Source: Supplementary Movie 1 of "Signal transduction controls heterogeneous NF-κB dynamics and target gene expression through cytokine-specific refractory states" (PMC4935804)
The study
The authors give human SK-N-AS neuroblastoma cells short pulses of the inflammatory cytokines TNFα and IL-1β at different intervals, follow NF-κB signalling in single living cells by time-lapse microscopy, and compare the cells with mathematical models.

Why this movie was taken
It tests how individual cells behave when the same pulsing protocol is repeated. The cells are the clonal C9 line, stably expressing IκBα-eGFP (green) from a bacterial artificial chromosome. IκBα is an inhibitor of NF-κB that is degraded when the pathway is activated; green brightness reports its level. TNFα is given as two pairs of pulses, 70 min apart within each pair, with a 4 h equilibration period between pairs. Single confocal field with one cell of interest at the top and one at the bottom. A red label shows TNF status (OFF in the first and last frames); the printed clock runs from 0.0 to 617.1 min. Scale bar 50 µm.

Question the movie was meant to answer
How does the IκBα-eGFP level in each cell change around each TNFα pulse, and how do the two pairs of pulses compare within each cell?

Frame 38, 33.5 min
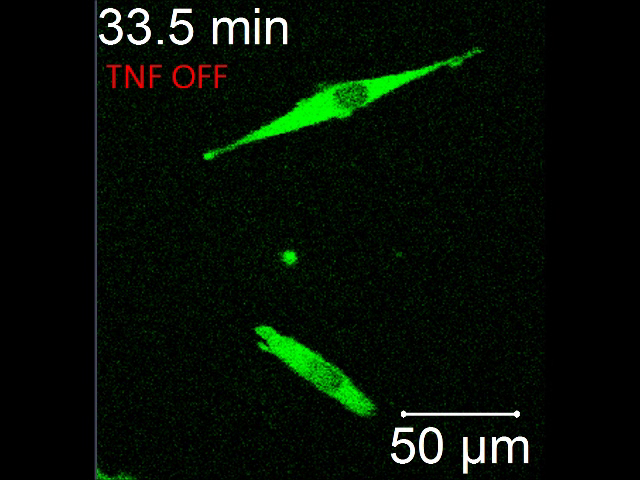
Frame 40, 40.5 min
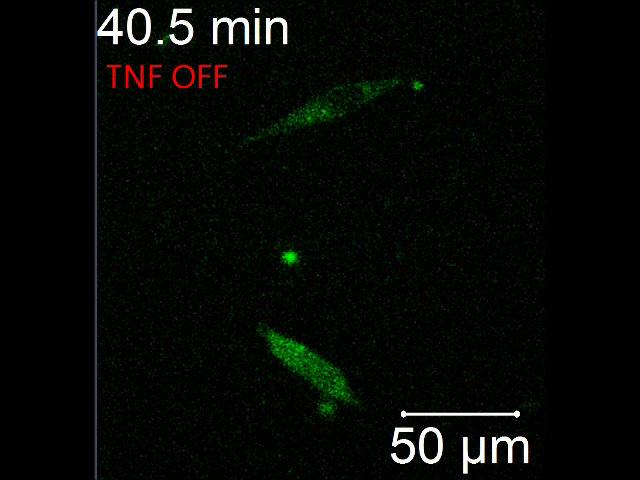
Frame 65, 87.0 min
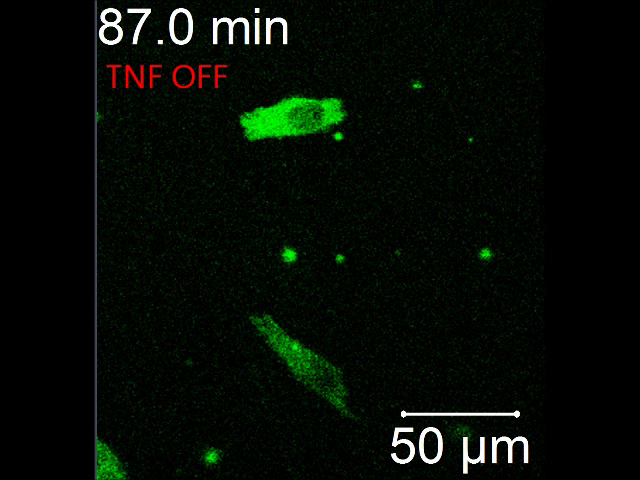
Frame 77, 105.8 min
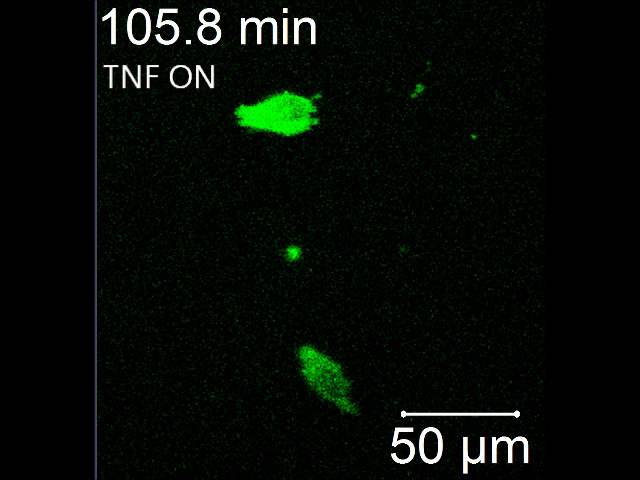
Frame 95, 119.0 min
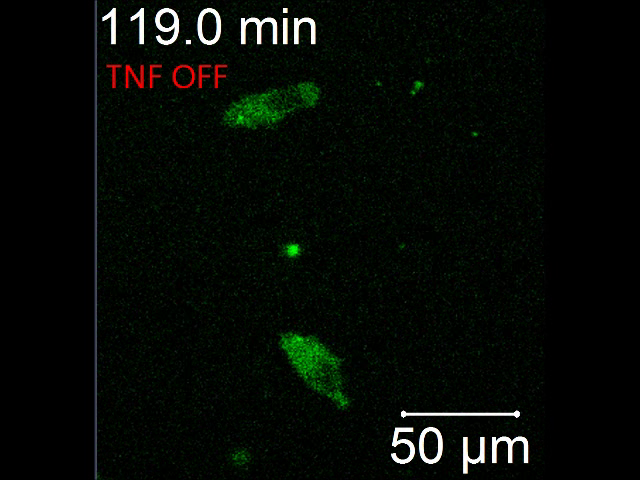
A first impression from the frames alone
Each cell repeats its own fixed response pattern: the upper cell degrades IκBα after all four pulses, the lower cell only after the first of each pair. Seen: both cells lose reporter by 40.5 and 354.6 min. After the pulses near 106 and 420 min, only the upper cell drains (119.0, 440.0 min), while the lower cell keeps or later gains reporter. Fractional losses after the first pulses are also alike within each cell. Established: TNF can leave the pathway temporarily refractory through IKK inactivation and A20 feedback. Inference: within one clonal line and one bath, the ability to answer at 70 min behaves like a lasting property of the cell over about 6 h, rather than a fresh random draw at each pulse. Two cells cannot establish this.

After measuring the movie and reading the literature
Each cell repeats its own TNF response pattern
When a pair of TNF pulses was repeated about five hours later, one cell again lost most of its IκBα after both pulses and its neighbour again lost it only after the first, which is the result this movie was published to illustrate.

Two cells cannot establish a rule, and the movie has no label for p65, A20 or kinase levels; the test against chance and the cause both rest on the authors' other data.

IκBα holds NF-κB inactive and is destroyed when TNFα activates the pathway, so loss of green marks a response. The first reader saw one cell respond to all four pulses and its neighbour only to the first pulse of each pair.

The pixels agree for 2 of 2 cells. The upper cell loses most of its signal after 4 of 4 pulses: 896 to 36, 434 to 135, 749 to about 42, and 618 to 141, in thousands of units. The lower cell loses its signal after both first pulses (592 to 41; 299 to 21). After both second pulses it ends higher than it began: 203-291 at the pulse, 377 by 129 min; 248 at the pulse, 397 by 463.6 min. A stationary debris spot shows no bleaching, and the cells diverge within the same frames.

Some measurements pull the other way. After pulse 2 the lower cell first declines by 7-12% relative to the spot over 13 min, against 61-64% in the upper cell, and after pulse 4 it is flat for 13 min. It also retracts just before pulse 2, losing a third of its area, so its starting value is uncertain. A weak response there is possible. The depth of loss after first pulses is similar in both cells, so it says nothing about individuality. The lower cell drained more slowly both times, but with one cell per class that is only a lead.

The interpretation is the authors' own. The movie legend names the top cell responsive and the bottom one non-responsive. The experiment was done to separate random from cell-fixed variation: 76 of 79 C9 cells kept their class, P<0.00001, and the traces and fractions are in Fig. 5d-f. Supp. Fig. 29 plots a responder over the four pulses. About 85% of 56 daughter pairs matched, with a discordant pair shown in Supp. Fig. 30. The proposed cause, fixed kinase levels acting against A20 feedback, comes from a model; A20 knockdown supports A20's part but not that it differed between these two cells.

Verdict: observation confirmed, with a possible weak response in the lower cell; interpretation supported by the authors' 79 cells, in this cell line and protocol only. The nearest known paper is the source itself, and nothing in the candidate is left as new.

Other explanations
1. Fresh random draw at each pulse. For: with about 70% responders, two matching cells are unremarkable, and these two cannot exclude it. Against: 76 of 79 cells kept class. About 0.03.
2. Optical artefact (focus, bleaching, clipping, shape). For: the lower cell retracts just before pulse 2, and the spot varies 15-20%. Against: the upper cell loses 61-64% relative to the spot while the lower loses 7-12% in the same frames. About 0.01 for the main contrast.
3. Lower cell sees less TNF. Against: same field and bath, and it loses over 85% after both first pulses. About 0.02.
4. Weak response hidden by resynthesis. For: its 7-12% decline after pulse 2 and 13-min plateau after pulse 4. Against: signal then climbs with no trough. In the paper one representative C9L non-responder at a 60 min interval has no second p65 translocation (Fig. 2h); that is another line, another interval and one cell. About 0.25; it would make the difference graded rather than all-or-none, but not remove the repeat.
5. A different stable cause, for instance receptor number: also sensitive in the authors' model (Supp. Fig. 28). Not separable here.

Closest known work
PMC4935804 (source; opened): same movie, cells, protocol and conclusion, with 79 cells, daughters and a model. Nothing in the candidate is left as new.
PMC4608393 (opened, passages): LPS pulses, all-or-none activation with cell-to-cell variation in receptor level; no same-cell re-challenge in the passages read.
PMC12334592 (opened, passages): same-cell IKK and NF-κB during cytokine pulses, variability assigned largely to receptor-level mechanisms; no re-challenge after equilibration in the passages read.
PMC5177917 (opened by keyword only; no match for second pulse, two pulses or refractory): short TNF pulse in HeLa and Kym-1.
PMC3695840 (abstract opening only, not opened): models extrinsic noise in NF-κB.

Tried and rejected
Duplicate-frame test: many repeats and a frozen clock, so unique frames were used. Debris-spot control for bleaching and focus: no trend. Box sums and fixed masks reproduce the segmented traces. Slope test with the upper cell as positive control: upper clearly negative after all pulses tested; lower near zero or slightly negative for about 13 min after pulse 2, then rising (the printout was cut off after the first pulse-4 window, so later pulse-4 values come). My earlier statements that the lower cell's pulse-2 dip was wholly optical, and that labelled p65 shows non-responders in general lack a second translocation, were too strong and are withdrawn. Depth of first-pulse loss as a cell-specific trait: rejected. Searches: no other same-cell re-challenge study found.

